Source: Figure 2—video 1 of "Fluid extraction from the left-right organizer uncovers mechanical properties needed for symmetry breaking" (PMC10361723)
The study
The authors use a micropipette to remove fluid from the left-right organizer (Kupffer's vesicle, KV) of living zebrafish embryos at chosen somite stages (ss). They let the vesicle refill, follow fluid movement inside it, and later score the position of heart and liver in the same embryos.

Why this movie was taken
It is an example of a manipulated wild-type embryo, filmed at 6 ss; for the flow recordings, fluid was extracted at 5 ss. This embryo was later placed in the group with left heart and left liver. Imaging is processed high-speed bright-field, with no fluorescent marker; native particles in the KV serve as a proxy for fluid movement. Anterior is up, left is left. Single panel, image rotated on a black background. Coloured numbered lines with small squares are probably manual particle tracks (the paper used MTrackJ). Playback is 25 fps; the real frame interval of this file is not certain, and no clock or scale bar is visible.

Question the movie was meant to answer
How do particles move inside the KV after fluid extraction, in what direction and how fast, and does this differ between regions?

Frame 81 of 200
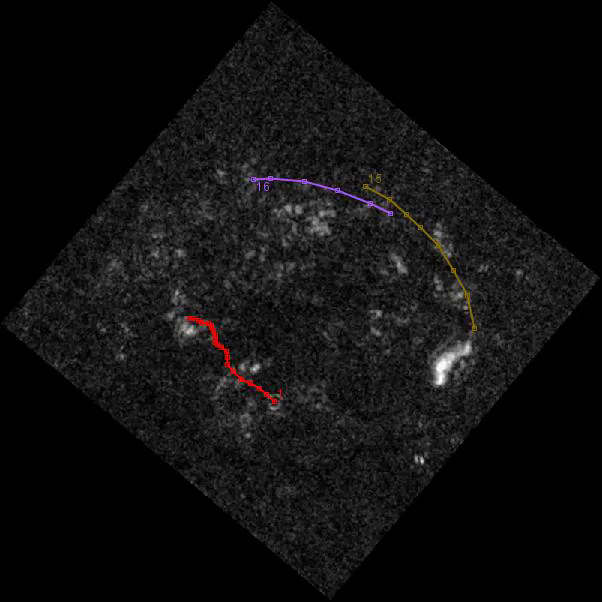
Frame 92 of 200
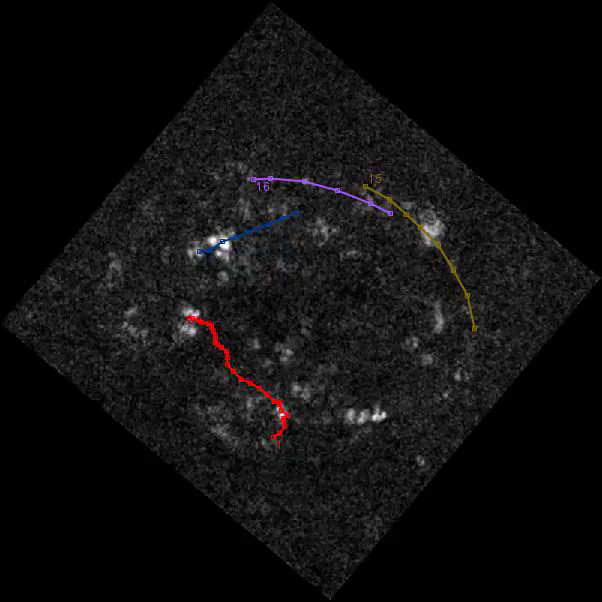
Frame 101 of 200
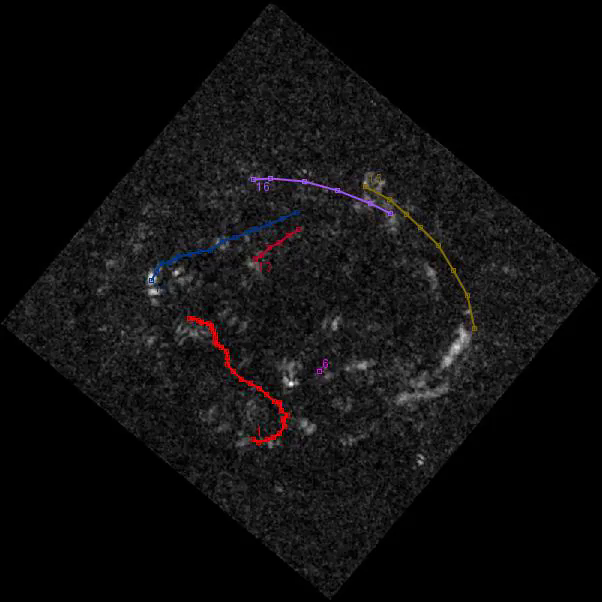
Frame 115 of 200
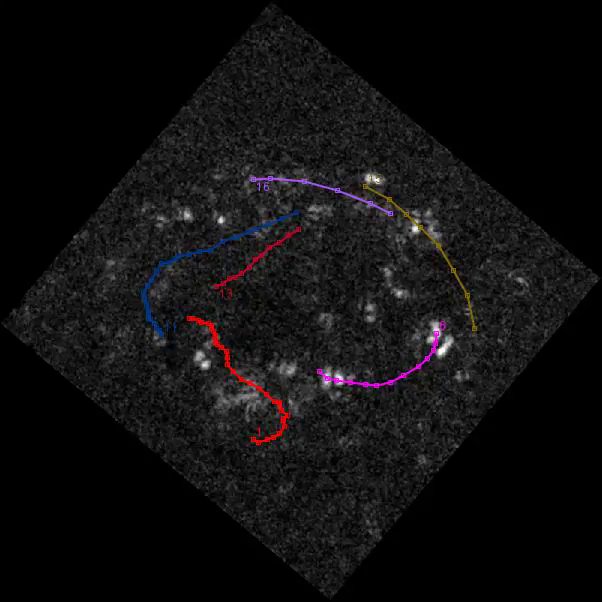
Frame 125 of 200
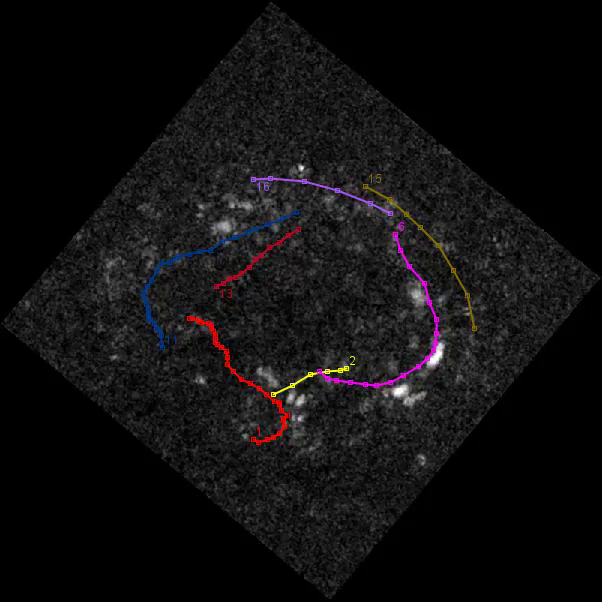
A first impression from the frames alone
Particle 1 turns clockwise, against the main circulation, where particle 12 later passes rightward. Seen: particle 1 moves posteriorly and right, then bends smoothly left by frames 92-101. This is a clockwise turn inside a counter-clockwise vesicle. At frames 187-200 particle 12 crosses close to the end of that hook while moving right. Particle 7, starting nearby at about frame 151, also goes right. Inference: reversed flow at one place and normal flow there later suggest a counter-rotating layer at another depth, a transient disturbance, or local circulation around a cilium with different orientation. Such a pocket could hold or mix signals locally. The particle is dim, so identity error remains possible.

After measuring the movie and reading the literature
A few particles circle backward at one spot
In one zebrafish left-right organizer whose fluid turns counter-clockwise, two clearly followed particles turned the opposite way at one small posterior-left spot, while others passed there in the normal direction; a nearby beating cilium is a likely but untested cause.

The tests that would prove a cause could not be run: there is no labelled cilium, no depth series, no raw high-speed data and no sham movie. A search-corrected test for a standing clockwise vortex came out negative (p = 0.12). What follows is therefore about a few particles in one embryo.

The zebrafish left-right organizer is a small vesicle in which cilia drive fluid counter-clockwise as seen from the dorsal side, and the main stream here does so. At one posterior-left spot, two discrete particles turn the other way. Particle 1, annotated by the authors, bends about 140 degrees clockwise and travels 33 pixels leftward. A follower nobody annotated takes the same route a few frames later, sweeping 165 degrees. Both leftward legs were recovered by a tracker that did not use the annotation.

Counted automatically at the most sensitive threshold, three passages under the hook go left and two go right; particle 12, which that tracker missed, also goes right. In two nearby control regions none of eight passages goes left; a third, to the left, has one leftward passage. Shuffling the frames almost abolishes these tracks. The reversal is thus real but mixed with normal motion, and it belongs mostly to short episodes: without them the posterior side shows no bias.

Two weak points remain. Particle 1's identity is uncertain before frame 89, where a brighter particle passes. The follower fades at frames 96-97, and the blind tracker did not bridge that gap.

The likely cause, inferred, is a cilium seen end-on. Both paths wrap a flickering disc about 40 pixels wide. Cilia here turn clockwise seen from the tip, and this laboratory images from the dorsal roof, so a ventral cilium should appear clockwise. Depth would then decide which particles turn. A layer at another depth, or a brief disturbance after extraction, is not excluded.

The other embryo does not repeat this turn; its posterior-left loops are counter-clockwise. It has small rotations elsewhere of both senses.

The paper mentions 'local variations' and some clockwise particles, but its plots pool particles by sector and would average such a spot away. The nearest paper opened models ventral cilia as antagonistic. What is left is a modest living example: two particles, one spot, one embryo.

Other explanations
1. Counter-rotating layer at another depth: about 15%. For: mixed directions at one xy place, and one leftward passage in the left neighbour. Against: 0 of 8 tracks reversed to the right and just above. No depth data, so not excluded.

2. Transient disturbance after extraction: about 15%. For: both discrete particles fall in one short window, f83-104, and there is no posterior signal in f1-50. Against: a weaker clockwise episode at f141-168, and the paper reports no directional difference between No-Defects and sham. No sham movie to test it.

3. Identity error, or shear read as rotation: about 10%. For: the f84-89 ambiguity of particle 1, the fading of the follower, and the anterior half of the ring lying in the rightward stream. Against: the leftward legs are recovered blind, and shuffled frames almost never give them.

4. Stroboscopic aliasing of the cilium (CBF about 38 Hz): about 5% for the whole effect. It could produce the f153-163 arcs; it does not explain particles moving a few px per frame along the hook. The real frame interval is unknown, so this was not tested directly.

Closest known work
NEAREST: PMC4980428 (Three-dimensional flow in Kupffer's Vesicle, passages opened). Same: models flow from single cilia and says ventral cilia are antagonistic and could drive clockwise flow. Differs: whole-vesicle model, no observed small eddy. What is left as new: two particles seen turning clockwise at one spot in a living embryo with normal situs.

PMC5544429 (Physical limits of flow sensing, passages opened). Same: cilia rotate clockwise from the distal end; flow perturbations near cilia called chaotic, citing Supatto 2008. Differs: no fixed reversed spot in the passages read.

PMC5383854 (passages opened): ventral-pole cilia antagonistic; dorsal-roof imaging. PMC8047213 (passages opened): same imaging geometry; nothing on eddies in the passages read.

Supatto 2008 was not found in the search and not read; it may already show such loops.

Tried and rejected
A permanent vortex: rejected, since the search-corrected ring test gives p = 0.12 and the posterior and left quadrants vanish without the two main episodes. Full-ring correlation alone: rejected, because the rightward stream over the anterior half gives the same sign. Window cross-correlation: only broad, near-zero peaks under the hook, undecided. Forward tracking of particle 1 and of the f153-163 arc: failed by jumping or losing the target. Repeat of the same eddy in the abnormal embryo: rejected, its posterior-left loops are counter-clockwise. The automatic tracker is incomplete: it missed particle 12 at all thresholds, so its counts are lower bounds.

